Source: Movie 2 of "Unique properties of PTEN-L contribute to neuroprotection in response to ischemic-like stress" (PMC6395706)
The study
The authors compare the phosphatase PTEN (403 amino acids) with a longer variant, PTEN-L, in mouse primary cortical neurons. Endogenous PTEN is removed with lentiviral Cre in neurons from conditional PTEN knockout embryos and replaced with one tagged variant, titrated to near-normal levels. They examine localisation, survival and binding partners.

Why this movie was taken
It is the shorter-PTEN recording in a set of three; the others show PTEN-L:EGFP and a nuclear-targeted PTEN-L. Live neurons at day 9 in culture receive 50 µM glutamate. Green is EGFP fused to the C-terminus of PTEN, so it reports where the PTEN fusion is. The mCherry channel (Cre reporter) is not shown. Single panel, spinning-disk confocal, 60x oil objective; z-planes were taken 1 µm apart, but whether this is one plane or a projection is not stated. One image every 10 min for 90 min (10 frames). No scale bar or clock in the frames.

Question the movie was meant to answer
How is PTEN:EGFP distributed within neurons, and does this change over time after glutamate?

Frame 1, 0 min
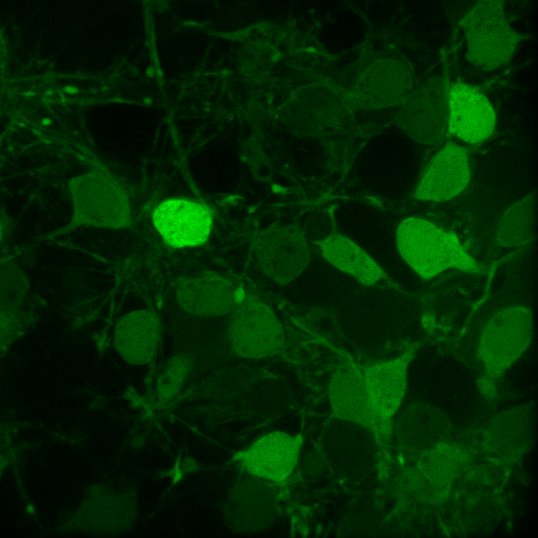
These cortical neurons depend on PTEN to convert the membrane lipid PIP3 back to PIP2, restraining PI3K-Akt growth and survival signalling. From other work, much PTEN sits in the cytosol in a closed, tail-phosphorylated form and binds the membrane only briefly, while some enters the nucleus. Here the tagged variant replaces endogenous PTEN. Glutamate will load the neurons with calcium, chiefly through NMDA receptors, and the test is whether this ischemia-like stress moves PTEN, for instance into the nucleus.

At this first time point PTEN:EGFP spreads through somata and into neurites, with no continuous bright rim to suggest stable enrichment at the plasma membrane. In the angular neuron at left, a large oval, probably the nucleus, is only slightly dimmer than the surrounding cytoplasm, so PTEN appears to occupy both compartments. Most other somata show no clear nuclear border; small dark spots are probably organelles or vesicles that exclude the protein.

Neurons differ widely in PTEN:EGFP level, and the dark, soma-sized gaps may be cells lacking it. Most labelled somata look intact, several with tapering processes. The brightest is compact and rounded, perhaps from high expression or poor health. Some neurites carry bright swellings, either normal varicosities or early beading; one frame cannot separate these.

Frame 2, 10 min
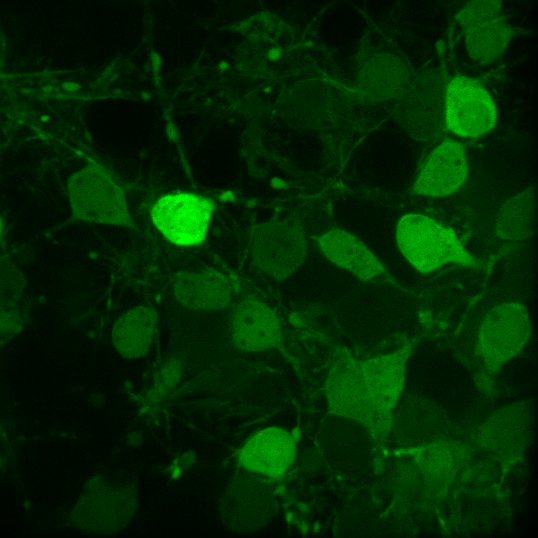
The neurites are beading and some cell bodies are already enlarging, a typical early response to excess glutamate. The long process above the brightest neuron was fairly smooth and now carries oval swellings joined by thin segments, and rounded PTEN:EGFP-filled swellings have appeared elsewhere in the neuropil. In cultured mouse cortical neurons, 10 min of NMDA is enough to bead dendrites [PMC4889853], and chloride and water entry is needed for the swelling in other preparations [PMC12502544]; the same is probably happening here. The swellings most likely look bright because they hold more cytoplasm, not because PTEN is recruited there. This favours injury over normal varicosities for the new swellings, although some were present at the start.

The bright upper-right soma covers about a fifth more area and the brightest soma about 7% more, probably from water entry, though the optical section also shifted. The lower-central soma looks rounder, with less obvious process bases, but is no larger, so it is not clearly swelling yet.

PTEN shows no general move into nuclei or to the membrane. A round outline, probably the nucleus, is now visible in the upper-right neuron, slightly dimmer than the cytoplasm around it. That outline, and the sharper dark spots in several somata, could reflect the same change of focus.

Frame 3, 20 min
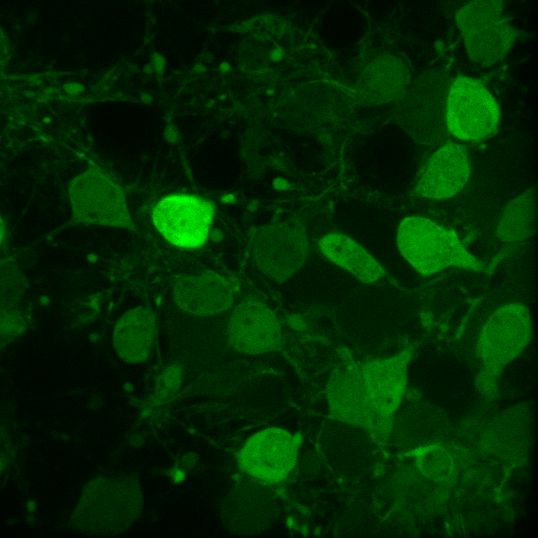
The neurites continue to break up into discrete swellings, and swelling now extends to more cell bodies, which still retain PTEN:EGFP. Along the long process above the brightest neuron, the swellings are rounder and the links between them fainter. A new round swelling has appeared beside that neuron. Continued ion and water entry with cytoskeletal failure would explain this, though thin links may persist below detection or outside the focal plane. The lower-central soma covers about a fifth more area than at 10 min, and the brightest and upper-right somata have also grown further, so soma swelling is likely, although the exact optical section affects the size. The spindle-shaped neuron has lost most of its upper taper and now has a blunt end, perhaps because that process is retracting or thinning.

Nuclear outlines are now clearer in the lower-central, far-right and lower-right neurons, and these nuclei are dimmer than the cytoplasm around them, by about a fifth in the lower-right cell. PTEN is still present on both sides. A nucleus dimmer than its cytoplasm is the opposite of nuclear accumulation, but altered cell shape or focus could have revealed it. PTEN still forms no continuous rim at the plasma membrane.

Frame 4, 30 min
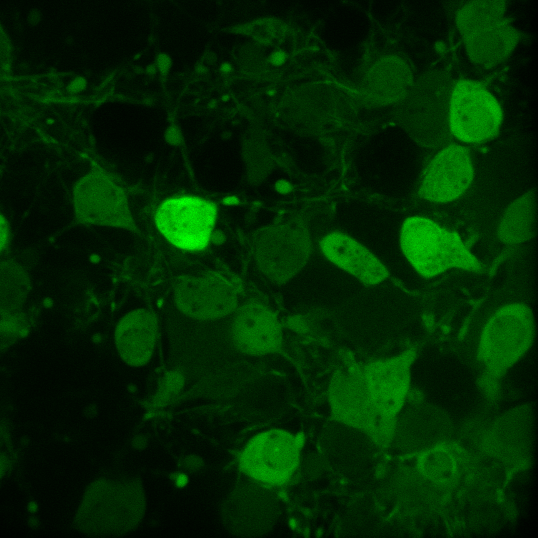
The damaged neurites are still swelling locally, although few clear new swellings form. The one on the long process above the brightest neuron goes from oval towards round and covers about a quarter more area, and an elongated one in the upper-left neuropil also becomes more compact. Membrane tension would favour rounding once the cytoskeleton no longer holds the swollen segments in a tube shape, but the gain in size suggests that water or displaced cytoplasm is also still entering. The process is not fully fragmented, since a thin stretch still runs from the swelling toward the brightest soma.

The somata keep their PTEN:EGFP and their general shape, so there is no visible sign of the abrupt leakage expected when a plasma membrane ruptures. In the lower-central and far-right neurons, the nucleus now stands out more clearly as dimmer than the surrounding cytoplasm. That argues against net nuclear import in these cells, though a small focal shift could sharpen the contrast, and export cannot be inferred. The spindle-shaped neuron stays blunt-ended, without further obvious shortening.

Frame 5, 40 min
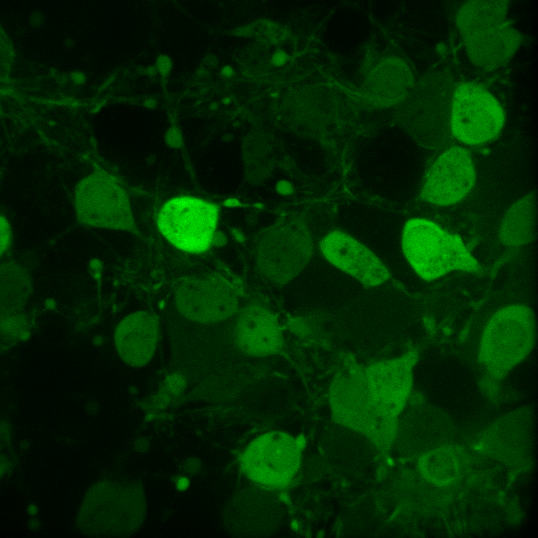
The injured neurites have settled into a slower phase, with surviving beads rounding up and still joined by thin links, while the somata keep their PTEN:EGFP. The elongated swelling in the upper-left neuropil is now nearly spherical. The bead below the angular neuron sits on a thin process that was not visible before, and a link runs outward from the swelling beside the brightest neuron. These links probably came into focus rather than grew, so some apparently isolated beads may be parts of continuous neurites, not detached fragments.

PTEN still shows no general shift into nuclei or to the membrane. In the lower-central and far-right neurons the nucleus stays as clearly dimmer than the cytoplasm as it was at 30 min, and the lower-right neuron keeps a bright cytoplasmic ring around its nucleus. Because the contrast persists in several cells for more than one time point, it gives moderate support for no net import so far, although fine processes are changing focus and the absolute levels depend on the optical section.

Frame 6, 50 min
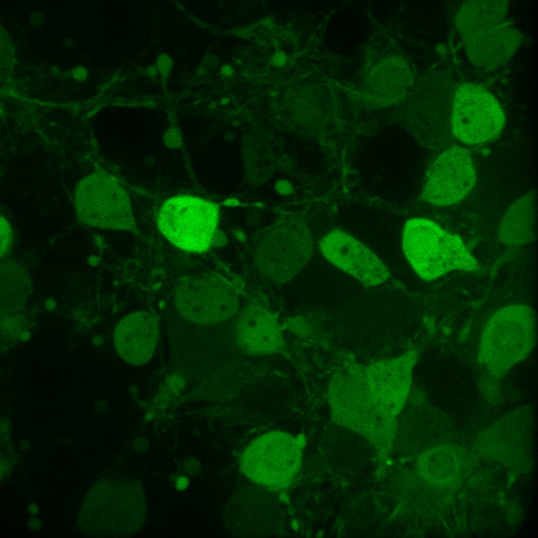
The neurons are in a slow phase of injury: the somata hold steady, while the damaged neurites still shift and remodel locally. Below the angular neuron, the bead has become more compact and its stalk has faded, while an irregular PTEN:EGFP-filled piece has appeared just above it. Small loops nearby are also clearer, although at least one was faintly present before. Neurites that have lost cytoskeletal support or tension could curl and recoil like this, but a focal shift could contribute, so I would not call it severing. The large swelling on the long process remains nearly spherical and is still linked toward the brightest soma.

PTEN's distribution within somata has not visibly changed. The far-right neuron's nucleus remains slightly dimmer than its cytoplasm, and no soma develops a membrane rim or loses its signal abruptly. Fifty minutes of glutamate has therefore produced neurite injury without evident bulk relocation of PTEN, though brief membrane binding or modest nuclear exchange could go unseen.

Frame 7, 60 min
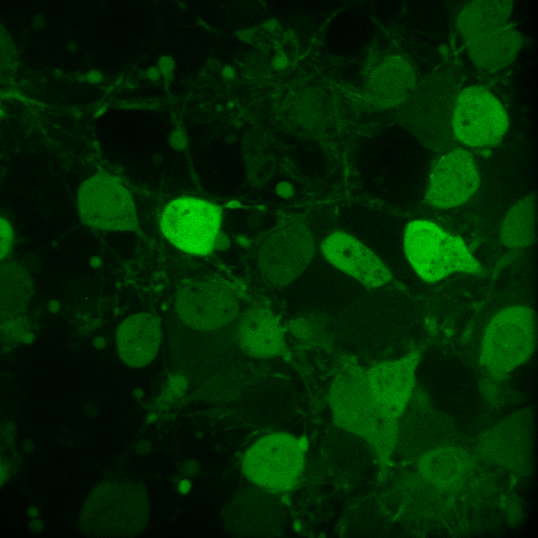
The neurons remain in the slow phase of injury: the somata broadly keep their shape and PTEN:EGFP, and the neurite swellings persist with little further breakdown. The large swelling on the long process is still nearly spherical and linked toward the brightest soma. One bead in the upper-left neuropil has shifted relative to its neighbours, perhaps as slack neurites drift or change tension. The irregular piece below the angular neuron has gone and the nearby loops are fainter, so my reading of local curling and recoil at 50 min now looks weaker than a change of focus.

The nuclei no longer behave alike. The far-right neuron's nucleus stays about 15% dimmer than its cytoplasm, as at 50 min, while the outlines in the lower-central and lower-right neurons have faded. Some nuclear entry of PTEN could even out the signal in those two cells, and so could a change in the optical section, but no nucleus becomes clearly brighter in absolute terms. At one hour, net import therefore remains unproven, with no sign of a continuous membrane rim.

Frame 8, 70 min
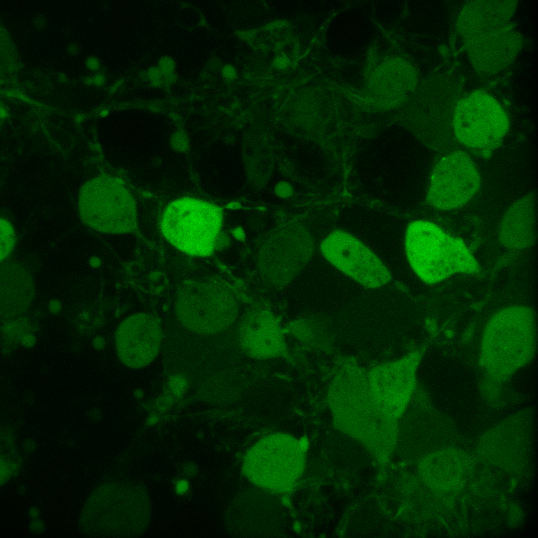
The neurites remain beaded, and two somata now change outline. The angular neuron has a smoother, fuller outline along its left and lower edges, although it keeps a corner where a process leaves. Its visible area has not increased, so this is rounding rather than measured swelling. Loss of tension from its processes or a weakening cortical cytoskeleton could round it like this, but a different optical section through the cell could too. The bright upper-right neuron has developed a lobed lower edge, with a dimmer bulge and a small round swelling against it. These could be membrane blebs, or a neighbouring swollen process coming into view.

Small swellings now stand out on the thin neurite between the angular neuron and the brightest one, and the upper-left beads form a denser cluster. Some may be new, while others probably drifted or came into focus. The large swelling on the long process is still linked toward the brightest soma, but its connection upward has faded, which does not prove severing.

The somata keep their PTEN:EGFP without a membrane rim. Nuclear outlines soften in the far-right and lower-right neurons, mainly as the cytoplasm dims rather than as the nuclei brighten, so this is not clear import.

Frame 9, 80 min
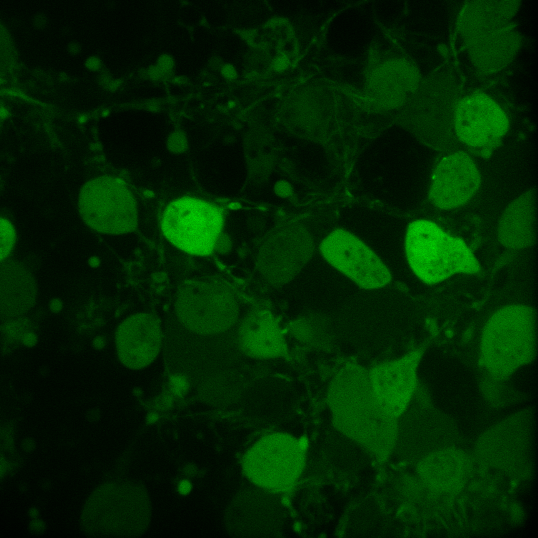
More somata are now changing shape. The spindle-shaped neuron broadens by about 7% without lengthening, which fits water entry into a cell body that has lost its upper process. The angular neuron keeps its fuller outline and has smoothed further along its upper edge, where a process base was visible at 70 min. A change lasting two frames makes real soma rounding somewhat more likely, probably from loss of process tension or a weakening cortical cytoskeleton. The change is small, though, and one corner still tapers into a neurite, so a shifted optical section remains possible. The upper-right neuron's lower edge stays lobed.

The neurites are still beaded and remodelling locally. A bright, drop-shaped swelling beside the brightest neuron has disappeared from view, while the dimmer round one touching that soma remains; the lost swelling may have retracted, drifted or left focus. The large swelling on the long process again shows a thin link running upward, so the faded connection at 70 min was not a break.

Small bright spots on the edge of the soma below the upper-right neuron stand out more strongly, and one appears in the upper-right neuron. They may be local PTEN clusters, vesicles or touching neurites. Otherwise PTEN:EGFP stays diffuse, with no population-wide nuclear accumulation, continuous membrane rim or abrupt loss.

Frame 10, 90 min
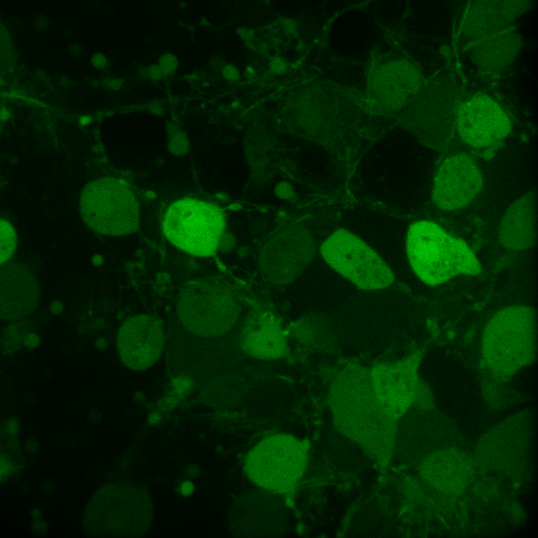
The neurons end the recording with beaded neurites and mostly intact, PTEN:EGFP-filled somata. The spindle-shaped neuron broadens by a further 5%, so slow soma swelling probably continues. The angular neuron keeps its fuller outline and tapering corner with little further rounding. Below the brightest neuron, the process base now joins its soma more continuously, and the large swelling on the long process is still linked toward that soma. Some connections therefore survive, although their improved visibility probably reflects focus.

In the tapered bright neuron at right, a rounded area free of dark spots remains brighter than the vesicle-rich cytoplasm. It was already distinct before this interval, and its own signal holds steady while the cytoplasm dims slightly. It could be a nucleus holding more PTEN, but could equally be a thicker, organelle-poor part of the soma. Without a nuclear marker, import stays unproven. The small bright spots on the edge of the soma below the upper-right neuron have dimmed but not vanished, and the spot in the upper-right neuron persists, so lasting local clustering is neither shown nor excluded. Over 90 min under glutamate, the neurites are visibly damaged and some somata swell, without a population-wide relocation of PTEN.

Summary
PTEN limits PI3K-Akt survival signalling by removing PIP3 from membranes. At 0 min PTEN:EGFP fills somata, probable nuclei and mostly smooth neurites. By 10-20 min under glutamate, neurites bead, and the spindle-shaped neuron loses its upper process. Chloride and water entry, with calcium overload, is known to accompany such beading [PMC12502544], although neither was measured here. Fewer clear new beads form after 30 min, but the large ones keep rounding and enlarging, and some stay joined by thin links, so the neurites are not wholly fragmented.

Somata do not all wait for the neurites. The upper-right and brightest somata enlarge by 10 min and the lower-central one by 20 min, ending about 35% larger in section. The spindle-shaped neuron broadens gradually, by about 30% overall and fastest after 70 min. The angular neuron rounds at 70-80 min without a larger section, and the upper-right one becomes lobed. Focal change may contribute. Most somata still hold PTEN:EGFP at 90 min, so gross membrane rupture is not evident, but the brightest, upper-right and lower-central somata dim by about 30% after 10 min while others hold steady. Dilution, slow leakage or focus could explain that better than uniform bleaching. Without an untreated control, glutamate is the probable but unproven cause.

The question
The movie answers this partly. PTEN:EGFP is diffuse throughout somata and neurites, and nuclear regions contain it at levels close to the cytoplasm. Neurite distribution changes clearly from 0 to 20 min, but PTEN in beads probably follows displaced cytoplasm. No lasting membrane rim or population-wide nuclear accumulation appears by 90 min. Nuclei of the far-right and lower-right neurons are about 15-20% dimmer than cytoplasm at 20-50 min, then nearly match it by 80-90 min, mostly because the cytoplasm dims. Modest exchange is possible. In the companion recordings under glutamate, PTEN-L starts excluded from nuclei and nearly evens out in five of six neurons measured, while nuclear-targeted PTEN-L appears in the cytoplasm of some cells from 20-30 min. Shorter PTEN starts nearly even, so similar mixing would be hard to see here. Focus drift and the lack of a nuclear marker prevent a firm conclusion, and the 10-min interval would miss brief membrane binding.

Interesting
1. Nuclear outlines emerge at 10-30 min and fade in the lower-central, far-right and lower-right neurons by 90 min. A leakier nuclear envelope, as the two-way mixing in the companion movies might suggest, or a focus shift could explain the fading. Confidence is low. Full z-stacks with a nuclear marker, free EGFP as control and nuclear photobleaching would separate these.

2. Dark spots gather near the tapered neuron's process base from 20-30 min, beside a spot-free, brighter area that is distinct from 30 min onward. They could be swollen mitochondria, endosomes or vacuoles crowding beside a nucleus. I am fairly sure of the pattern but unsure of its identity. Mitochondrial, lysosomal and nuclear dyes would test it.

3. Neurons differ in timing: some somata swell as early as the neurites bead, others only after 70 min. Differences in glutamate receptors, volume regulation or health might explain this. The variation is fairly certain, the cause is not. Calcium imaging with a volume marker, NMDA-receptor blockade and glutamate washout would test the mechanism and reversibility.

